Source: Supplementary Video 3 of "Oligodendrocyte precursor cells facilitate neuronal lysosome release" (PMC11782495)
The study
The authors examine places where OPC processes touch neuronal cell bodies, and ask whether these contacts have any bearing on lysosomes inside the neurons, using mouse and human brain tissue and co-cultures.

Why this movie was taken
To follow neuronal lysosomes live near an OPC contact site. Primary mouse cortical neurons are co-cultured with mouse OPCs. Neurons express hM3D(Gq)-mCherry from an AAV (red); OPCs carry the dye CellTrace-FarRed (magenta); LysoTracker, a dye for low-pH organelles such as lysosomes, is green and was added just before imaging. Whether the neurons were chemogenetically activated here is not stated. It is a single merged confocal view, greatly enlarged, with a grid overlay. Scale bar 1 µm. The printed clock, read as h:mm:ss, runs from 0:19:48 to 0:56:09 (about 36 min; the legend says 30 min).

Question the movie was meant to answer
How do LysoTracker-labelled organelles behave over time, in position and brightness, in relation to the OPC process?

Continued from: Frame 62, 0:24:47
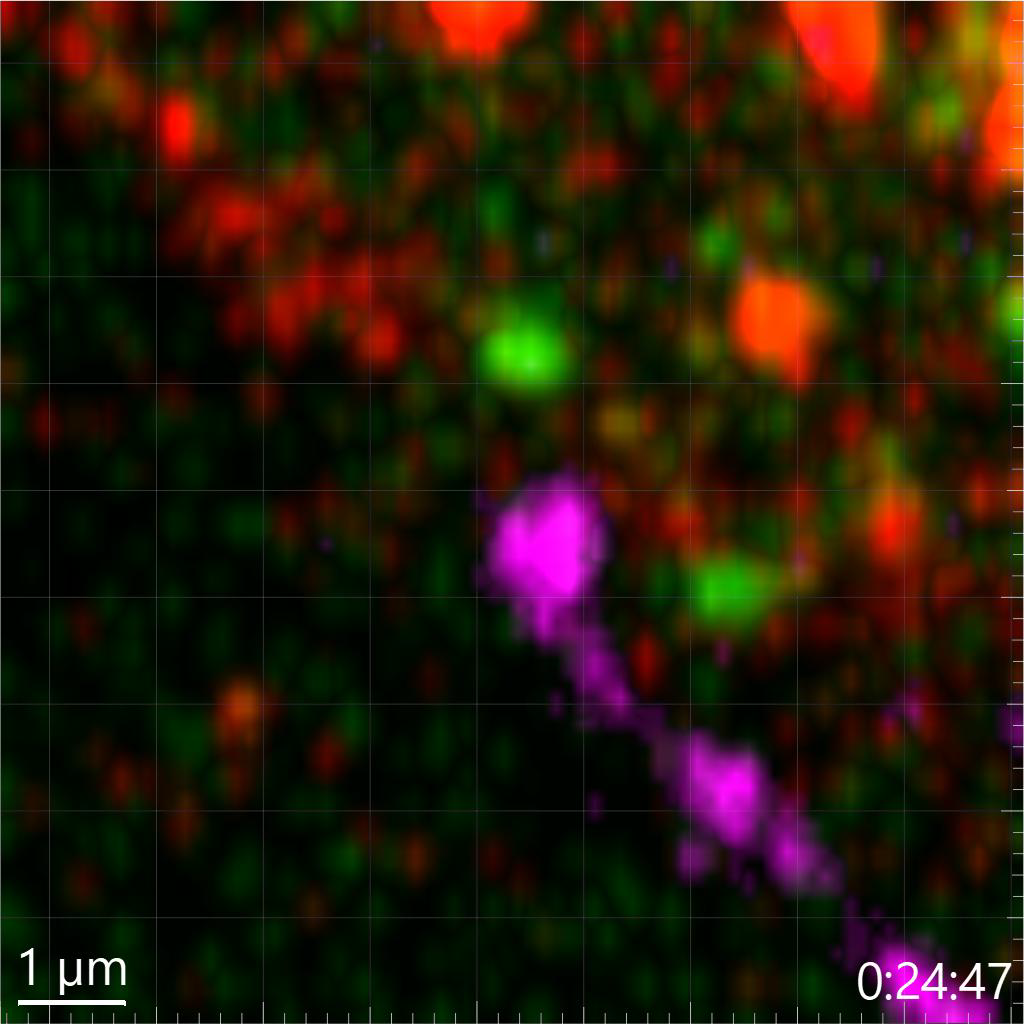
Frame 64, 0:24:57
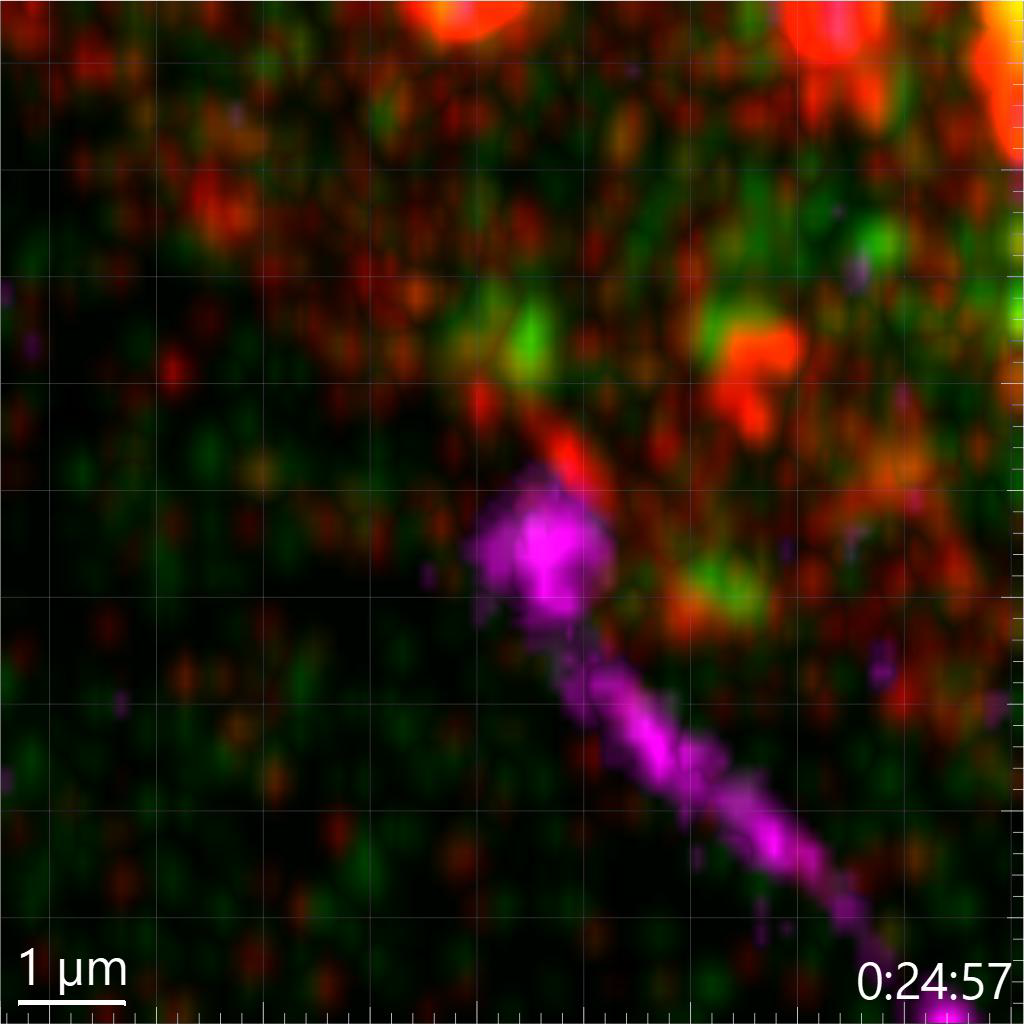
Both of the neuron's acidic organelles near the OPC tip lose LysoTracker signal without moving closer. The drop comes in a single step, since 0:24:52 seems to repeat the image before it. The smaller organelle narrows to a dimmer body, still about 0.8 µm from the swelling. The second organelle stays in place but becomes a patchy LysoTracker body with mCherry on its OPC-facing side, which fits a rotating endolysosome or two abutting compartments.

LysoTracker puncta brighten deeper in the neuron, so bleaching cannot explain the losses. The simultaneous dimming, with the OPC shaft filling in and the large mCherry compartment changing shape, favours a small shift in focus. Partial release or a pH rise at both is possible, but no fusion is resolved.

A rod-like mCherry structure about 1 µm long now abuts the OPC swelling, reaching back toward the smaller organelle. It may be a tubular carrier or a patch of neuronal membrane, and it gives the strongest support yet for contact, though touching membranes are not resolved.

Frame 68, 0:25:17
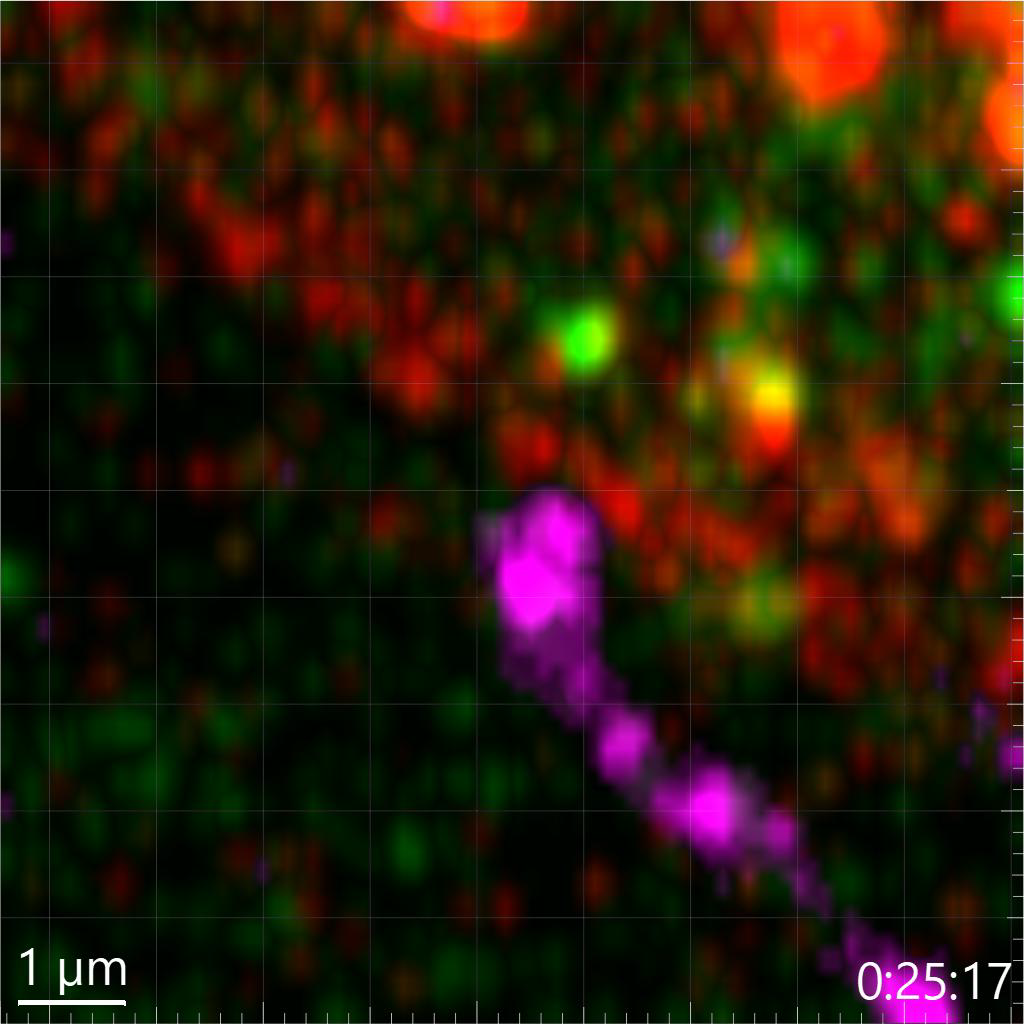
The neuron's smaller acidic organelle regains its LysoTracker signal, so its last dimming was probably not lasting release. It is compact and bright by 0:25:07, still about 0.8 µm from the OPC swelling, then shifts about 0.4 µm sideways and slightly deeper by 0:25:17, leaving a gap of about 1 µm. This fits loose confinement near the contact better than capture.

The second organelle goes the other way, thinning to mixed LysoTracker and mCherry patches and then to one faint body, roughly 1 µm or more from the swelling. Partial release, a pH rise or departure from focus all remain possible, but no membrane fusion is resolved.

The large mCherry compartment, further inside the neuron, becomes compact with strong LysoTracker overlap at one end, supporting receptor in, or against, an acidic endolysosome.

The rod is gone by 0:25:07, so it was transient or moved out of focus. By 0:25:17, mCherry puncta form an oblique band passing the anchored OPC tip, probably tracing the neuronal edge and making contact more plausible.

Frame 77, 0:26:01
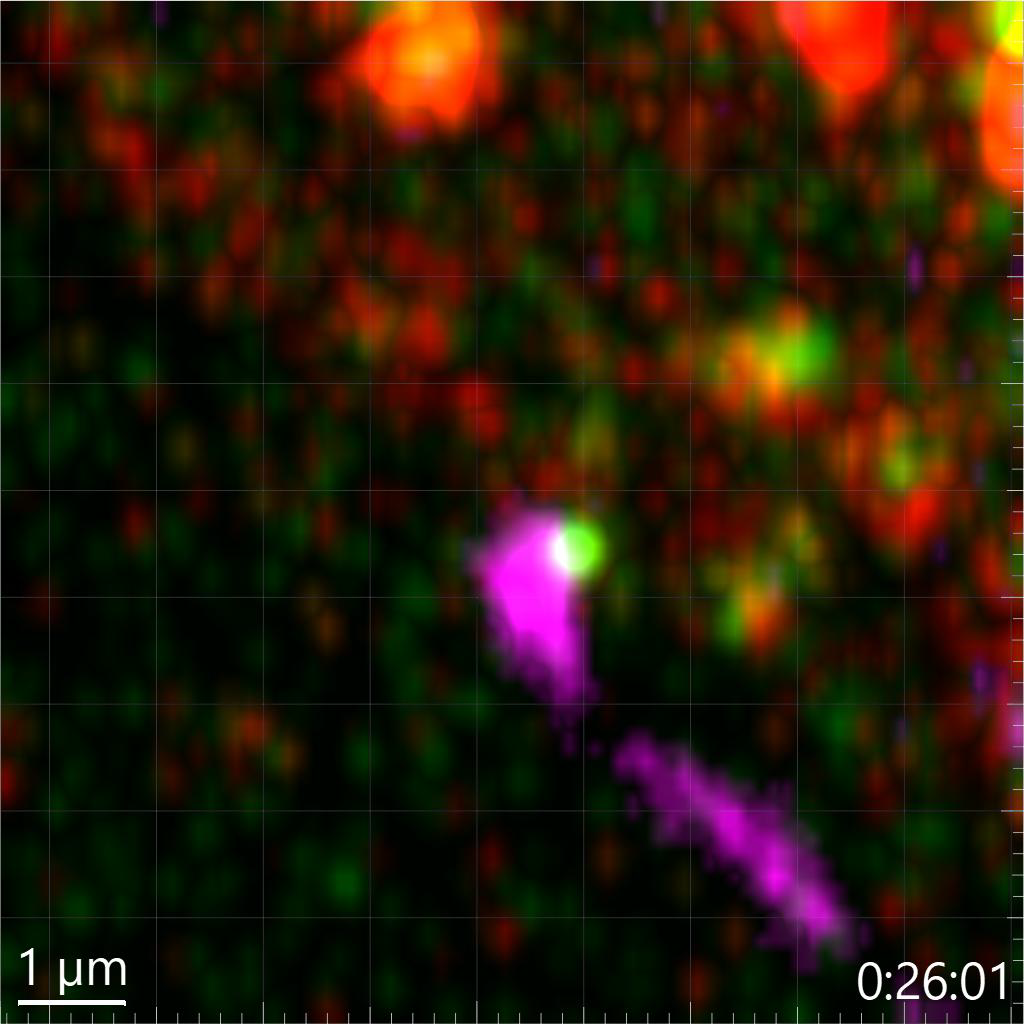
The neuron's smaller acidic organelle returns to the OPC process and this time reaches it. It lingers about 1 µm away until 0:25:31, edges closer and dims by 0:25:41, then covers roughly 1 µm to touch the swelling by 0:25:51. By 0:26:01 it has slid another 0.5 µm along the swelling's flank, where LysoTracker and CellTrace overlap. The swelling and the large mCherry compartment shift much less, so the organelle closed the gap. A pause, a fast run and slowing at the tip again fit motor transport, and a second visit makes chance arrival less likely, though this is still one organelle.

It arrives compact and bright, so it remains acidic and has not visibly discharged. The overlap probably means apposition within the microscope's resolution, or one cell lying over the other; fusion with the neuronal membrane or transfer into the OPC cannot be inferred.

The second organelle stays over 1 µm away as a patchy LysoTracker–mCherry body, its LysoTracker signal returning by 0:25:51, so its earlier fading was not complete emptying if this is the same organelle.

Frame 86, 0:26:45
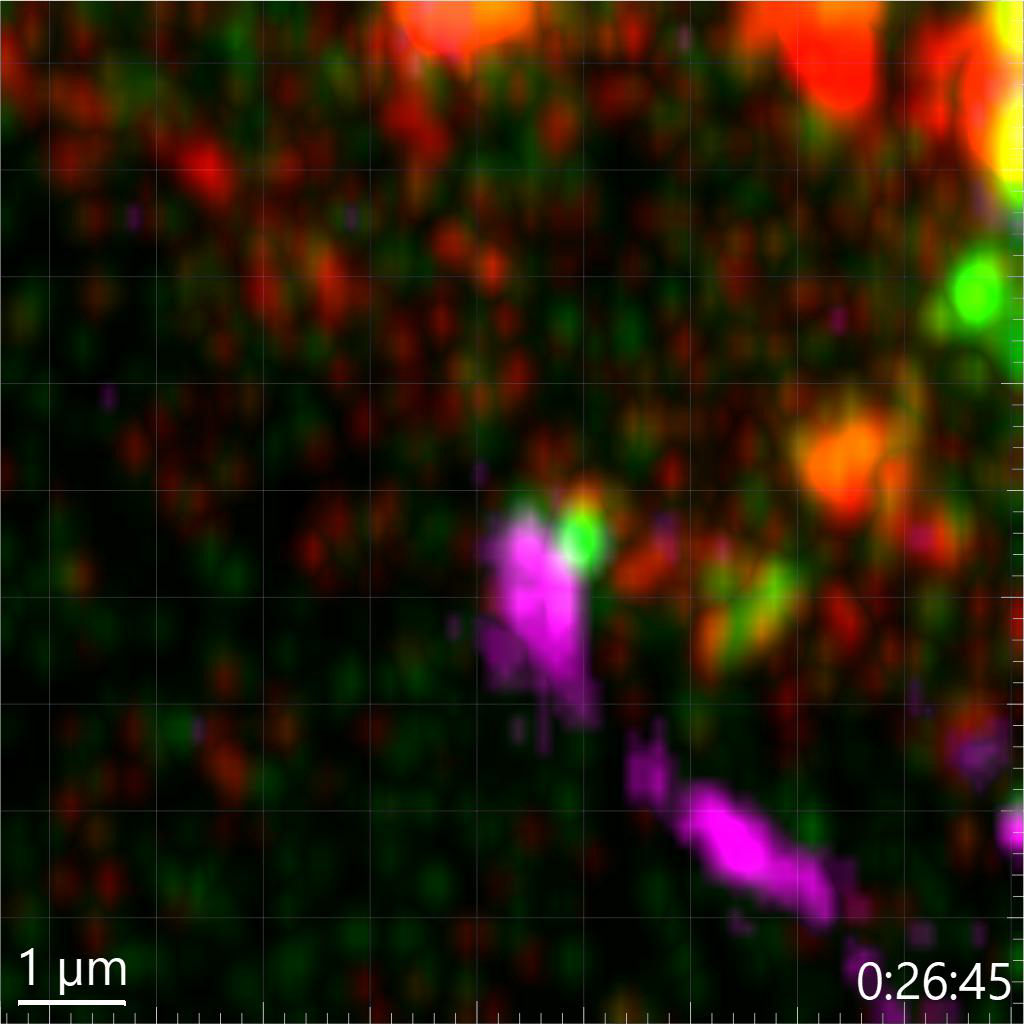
The neuron's smaller acidic organelle stays at the OPC tip, apart from one brief step back. By 0:26:11 it has moved about 0.6 µm to the swelling's edge, and by 0:26:15 it overlaps it again; 0:26:20 repeats that image. At 0:26:30 LysoTracker and CellTrace overlap almost completely, then partly separate, leaving the organelle on the swelling's neuron-facing flank at 0:26:45. This separation favours two apposed structures, or one above the other, over merging or stable transfer. A mostly settled stay of nearly a minute since first contact fits tethering after motor transport, though the step back suggests loose capture. The organelle stays bright, so it shows no clear release.

The second organelle stays over 1 µm away, fading and then stretching into a patchy LysoTracker body by 0:26:40, so it neither follows nor lastingly empties.

The large mCherry compartment creeps about 1 µm toward the second organelle without reaching it. LysoTracker lies beside its mCherry at 0:26:15 and overlaps later, which suggests closely abutting compartments at least part of the time.

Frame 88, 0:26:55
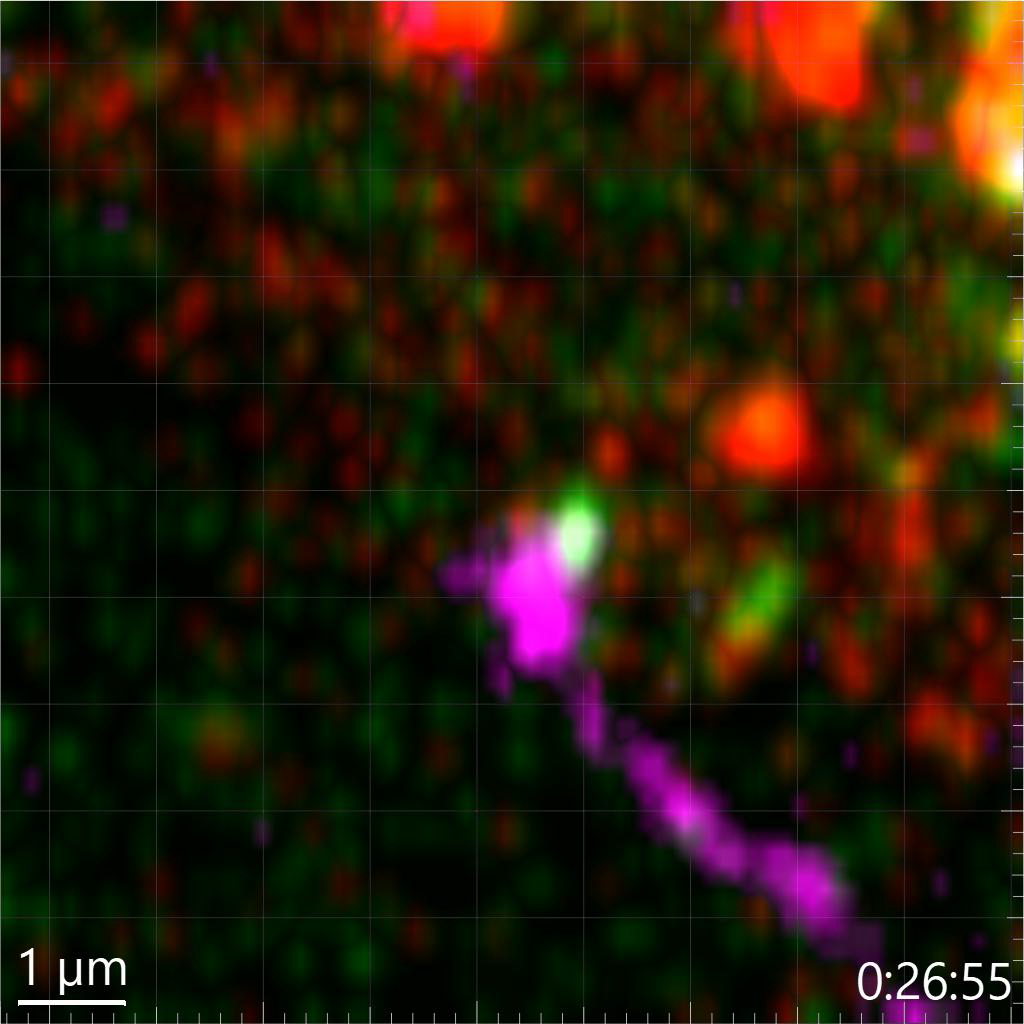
The neuron's smaller acidic organelle stays docked at the OPC tip, moving less than 0.1 µm in 10 s while its surroundings rearrange. This holds the stay at just over a minute since first contact and strengthens the case for tethering. The change is seen as one step, because 0:26:50 seems to repeat the earlier image. LysoTracker and CellTrace now overlap more on the swelling's neuron-facing flank, and the organelle remains bright, so it shows no acid loss. The returning overlap still fits close apposition or one structure over the other better than transfer.

Deeper in the neuron, the large mCherry compartment shifts about 0.8 µm and loses most of its LysoTracker overlap, suggesting an abutting acidic organelle that separated or left focus. A bright acidic punctum nearby also disappears, by transport or focus. The second organelle narrows in place, over 1 µm from the tip.

The OPC neck fills in again, and a faint side extension appears on the swelling, perhaps a small protrusion.

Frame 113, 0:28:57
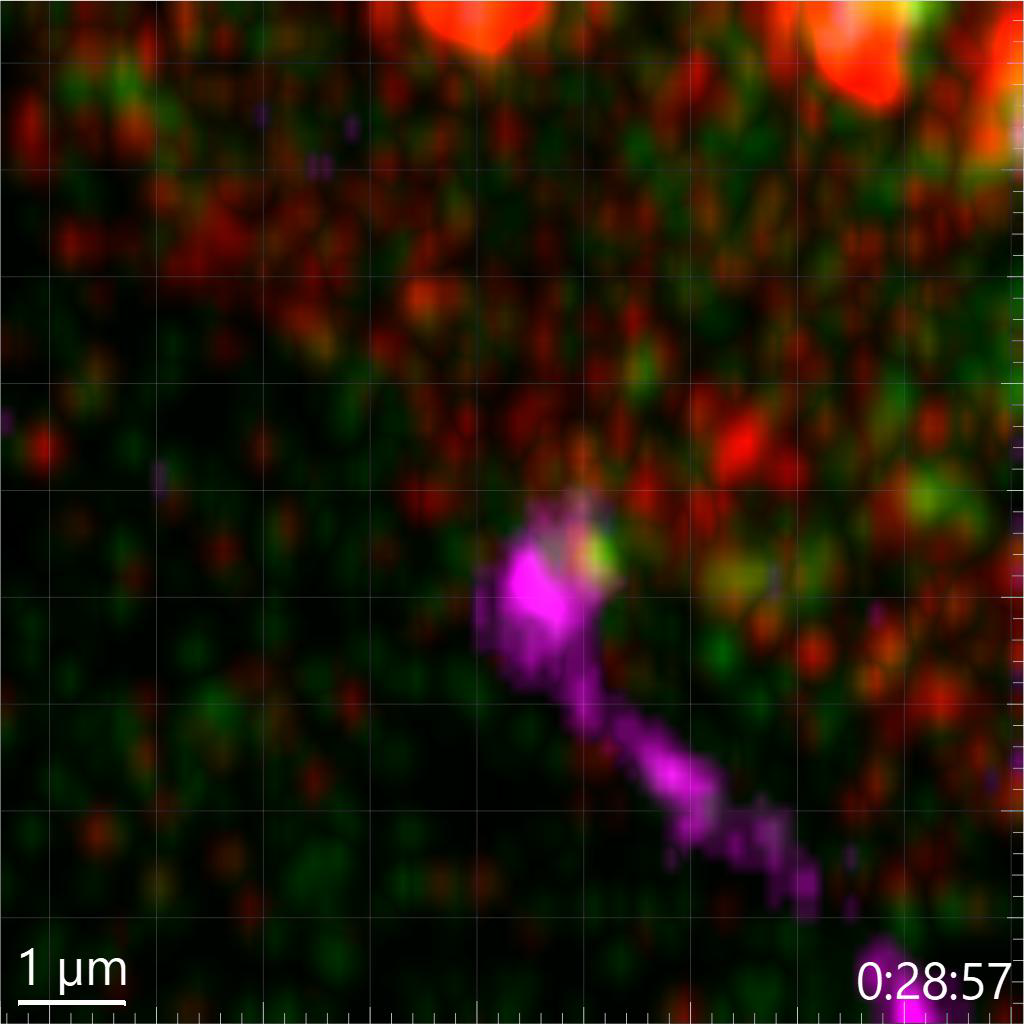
The neuron's smaller acidic organelle stays docked at the OPC tip for two more minutes and twice loses about half of its LysoTracker signal. The first loss comes at 0:27:19, when only a pale body overlaps a patchy, paler swelling, and it is reversed in the next new image, by 0:27:29. So brief a fade, shared with the swelling, fits a focus shift better than release. The organelle is held within a few tenths of a micrometre of the swelling's neuron-facing flank, about three minutes since first contact, which strengthens tethering over a chance pause. LysoTracker overlaps CellTrace heavily at 0:27:14 but is more nearly distinct from it at 0:28:38, so apposition still fits better than merging or transfer.

The organelle is bright through 0:28:48, but by 0:28:57 only a small, dim body remains, overlapping mCherry. This second loss could mean partial release or a pH rise. However, the second organelle, over 1 µm away, brightens at 0:28:38 and fades over the same images, and the large mCherry compartment shrinks too, so a focus shift is at least as likely. The swelling stays visible, but it is larger and might tolerate such a shift. No fusion is resolved.

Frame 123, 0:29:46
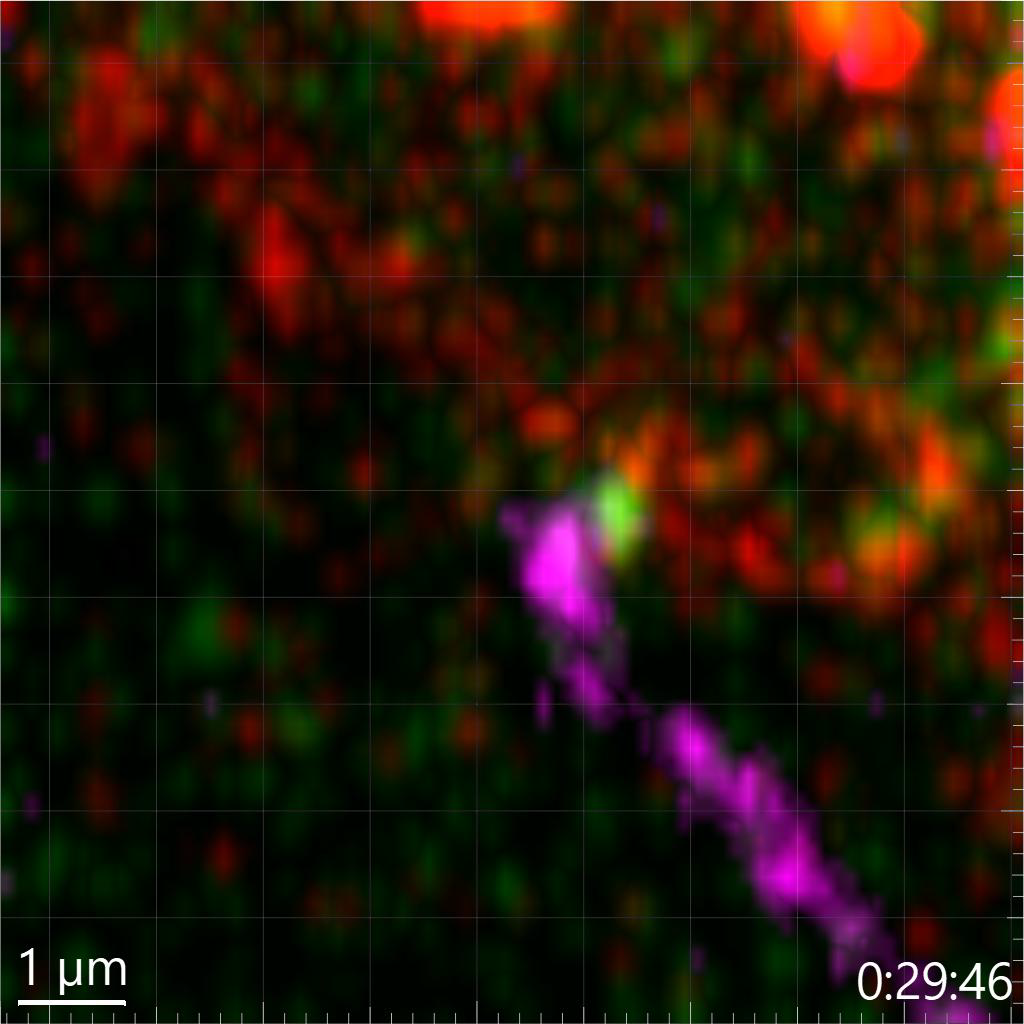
The neuron's docked acidic organelle recovers its LysoTracker signal at the OPC tip, so the loss at 0:28:57 was not lasting release. Signal is returning in the next new image, at 0:29:02, and the organelle is bright by 0:29:12 and stays clearly labelled to 0:29:46, though paler at the end. A brief focus shift or transient pH rise explains this better than discharge of its contents. Partial release followed by reacidification cannot be excluded, but no fusion is resolved.

The organelle has now spent almost four minutes at or near the swelling since first contact. Over this interval, it and the swelling both end about 0.4 µm further along in roughly the same direction, more than the large mCherry compartments shift. This fits tethering at an apposed surface, although the movement is small. LysoTracker and CellTrace overlap at 0:29:12 but are largely distinct by 0:29:32, again favouring apposition over transfer. mCherry puncta on its other side suggest it sits at the neuronal edge.

The second organelle brightens and fades about 2 µm away without following. At 0:29:46 only a mixed LysoTracker–mCherry body remains, still farther off and perhaps a different compartment.

